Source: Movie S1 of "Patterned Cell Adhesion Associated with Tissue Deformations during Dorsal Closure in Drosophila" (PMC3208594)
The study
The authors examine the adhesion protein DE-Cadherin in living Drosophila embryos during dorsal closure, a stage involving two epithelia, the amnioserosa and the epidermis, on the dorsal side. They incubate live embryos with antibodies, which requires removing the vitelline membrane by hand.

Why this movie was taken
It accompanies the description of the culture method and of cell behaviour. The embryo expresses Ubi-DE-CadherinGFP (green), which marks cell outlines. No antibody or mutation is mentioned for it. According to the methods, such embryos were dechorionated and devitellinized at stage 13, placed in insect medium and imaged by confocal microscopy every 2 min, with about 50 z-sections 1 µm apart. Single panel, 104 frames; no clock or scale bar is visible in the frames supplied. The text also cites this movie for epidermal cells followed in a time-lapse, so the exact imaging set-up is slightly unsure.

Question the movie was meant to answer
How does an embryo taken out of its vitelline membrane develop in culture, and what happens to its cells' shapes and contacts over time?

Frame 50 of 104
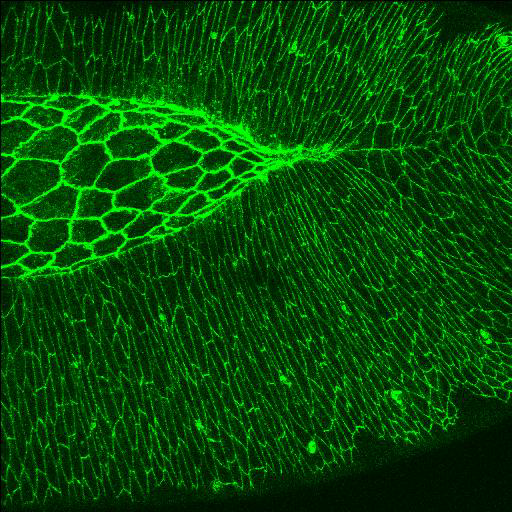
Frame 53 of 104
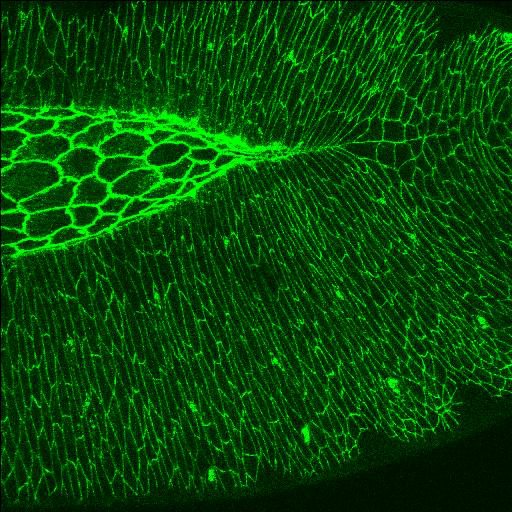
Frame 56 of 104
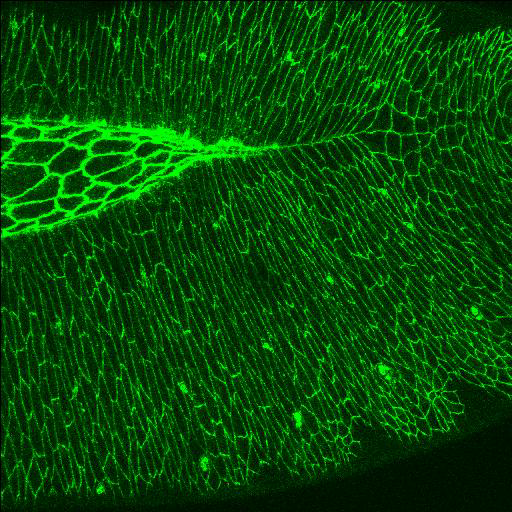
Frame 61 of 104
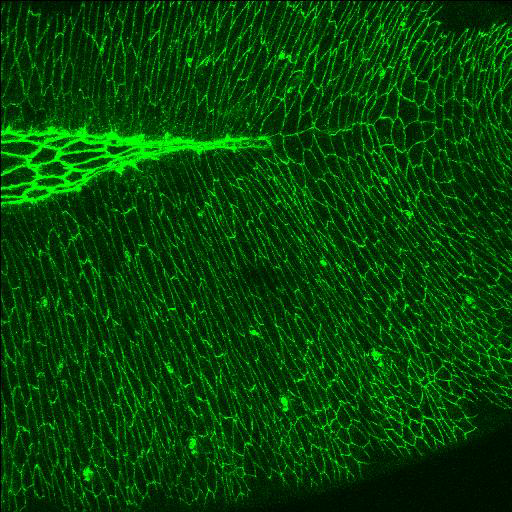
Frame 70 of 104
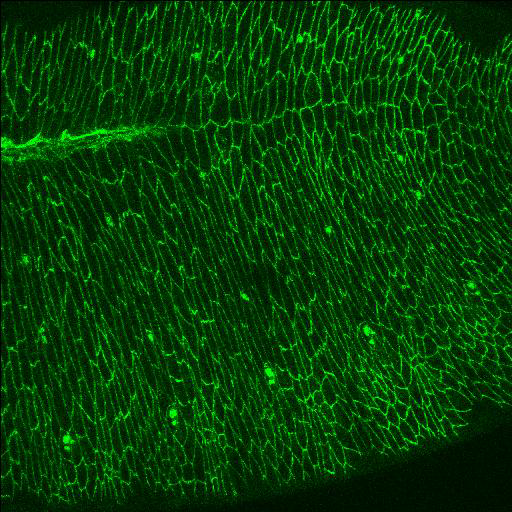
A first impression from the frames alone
Outward-pointing DE-Cadherin spikes form along the closing edges and outlast the amnioserosa outlines. Seen: as the amnioserosa is squeezed, its formerly smooth border becomes toothed. Triangular, DE-Cadherin-rich spikes point away from the amnioserosa into the epidermis, clearly on both sides by about frames 59-68. When the band dims around frame 70, some of these points along the opposite edge remain among the last bright material, with a clump still present at frame 77. The notes describe the band but not the spikes. Inference: they could be junction corners pulled outward by epidermal cells, excess amnioserosa membrane tucked beneath the epidermis, or adhesion sites at leading-edge cell corners. If they are load-bearing corners, they would mark where epidermis stays attached to amnioserosa as it sinks.

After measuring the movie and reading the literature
Cadherin spikes on the closing edge
In one fly embryo, the edge of the tissue that is squeezed shut on the back becomes spiky with adhesion protein, and several spikes sit where junctions between that tissue's outermost cells already ended before the spikes stood out.

What cannot be said comes first. There are no z-sections, actin or myosin signal, or cuts, so neither the depth of the spikes nor any load on them can be tested, and there is one embryo and no second movie.

Late in dorsal closure the amnioserosa is squeezed between two epidermal sheets, and its border becomes toothed. The teeth are real: they occur on both flanks, clearly at frames 55-68, stronger on the far flank, and form continuous streaks in kymographs of the straightened edge. They are usually two to three epidermal cell widths apart and stand about 3.5-7.5 px out.

They do not start at frame 53. The far border is smooth at frames 30-42, but amnioserosa junctions already end on it, and counts and heights show no step, although the edge fit is poor before frame 50. Of ten spikes tracked backwards, I judge by eye that six, or five without a doubtful track, reach a bright plug or seam between two peripheral amnioserosa cells by frames 46-52; four lie in crowded regions and cannot be called. An automatic score supports 5 of 9 at frames 50-53: all four on the near flank but one of five on the far flank. Far-flank tests before frame 54, and direct tests after frame 58 on both flanks, were not significant. So about half the spikes have an amnioserosa-junction origin; I do not extend this to all. That the junction ends slide beneath the epidermis is inference.

The main rival is that spikes mark epidermal cell corners. Spikes align weakly with epidermal lines, and Fig S3D', a fixed wild-type embryo late in closure, shows small stubs at many such lines. Both origins may share positions.

That spikes outlast the amnioserosa outlines holds for the far flank only: three points at frame 70 and one clump to about 77; none on the near flank. The signal dips at frame 72 and recovers at 75, so z-sampling affects this.

The paper does not describe the spikes, though Fig S3D' shows a ragged edge. The supplied movie matches Fig 1A, not the whole embryo of Fig 1F captioned as Movie S1. The nearest paper opened, PMC9553006, summarises cadherin puncta along the late leading edge and leading cells spread over wedge-shaped amnioserosa cells. What remains new is a small descriptive count in one embryo.

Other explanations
1. Leading-edge epidermal cell corners, or cadherin puncta at actin nucleating centres, pulled outward (about 30% as main cause; both may share positions). For: alignment with epidermal lines (z 0.29 upper, 108 spike-frames, p 0.0003; 0.25 lower, 101 spike-frames, p 0.005; pseudoreplicated, one shear per edge); stubs at many epidermal lines in Fig S3D'. Against: spikes here are sparser than epidermal lines, and 5-6 of 10 trace to amnioserosa seams.
2. Folded amnioserosa membrane or fragments (about 12%). For: haze and puncta beside the upper edge from about frame 45. Against: sharp, trackable points. No membrane marker, so untested.
3. Projection or display artefact as whole cause (about 8%). For: the stronger flank is the oblique one; dimming reverses at 72-75. Against: both flanks, persistence over frames, ragged edge in a fixed embryo.
4. Load-bearing anchors: untested.

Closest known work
Nearest opened: PMC9553006 (passages). It summarises that late in closure E-cadherin/Armadillo collect in puncta acting as actin nucleating centres along the leading edge (citing Gorfinkiel and Arias 2007) and that leading-edge cells spread over wedge-shaped amnioserosa cells (citing Narasimha and Brown 2004). Same: discrete cadherin sites, overlapping interface. Left as new: only that 5-6 of 10 outward spikes in one embryo trace to amnioserosa-amnioserosa seams. The two cited originals were not opened.
Others opened at passages: PMC12402285 (amnioserosa internalised under epidermis); PMC6469929 (remodelling of fusing epidermal interfaces); PMC10803605 (integrins at the interface); PMC9148979, PMC5851697, PMC5339884, PMC7665897, PMC4718732: no matching spikes in passages read. Search result opening only: PMC6291457 (junction shortening).

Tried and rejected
Threshold contour roughness failed by jumping to inner junctions in early frames. Straightened-edge counts show no onset. Direct spike-to-seam test negative at frames 59-64 on both edges and weak on the upper edge at 53-58. Per-spike scoring left about half of spikes unsupported. Saturation and bleaching rejected as causes; focus or z-range kept for the swings at frames 70-75.

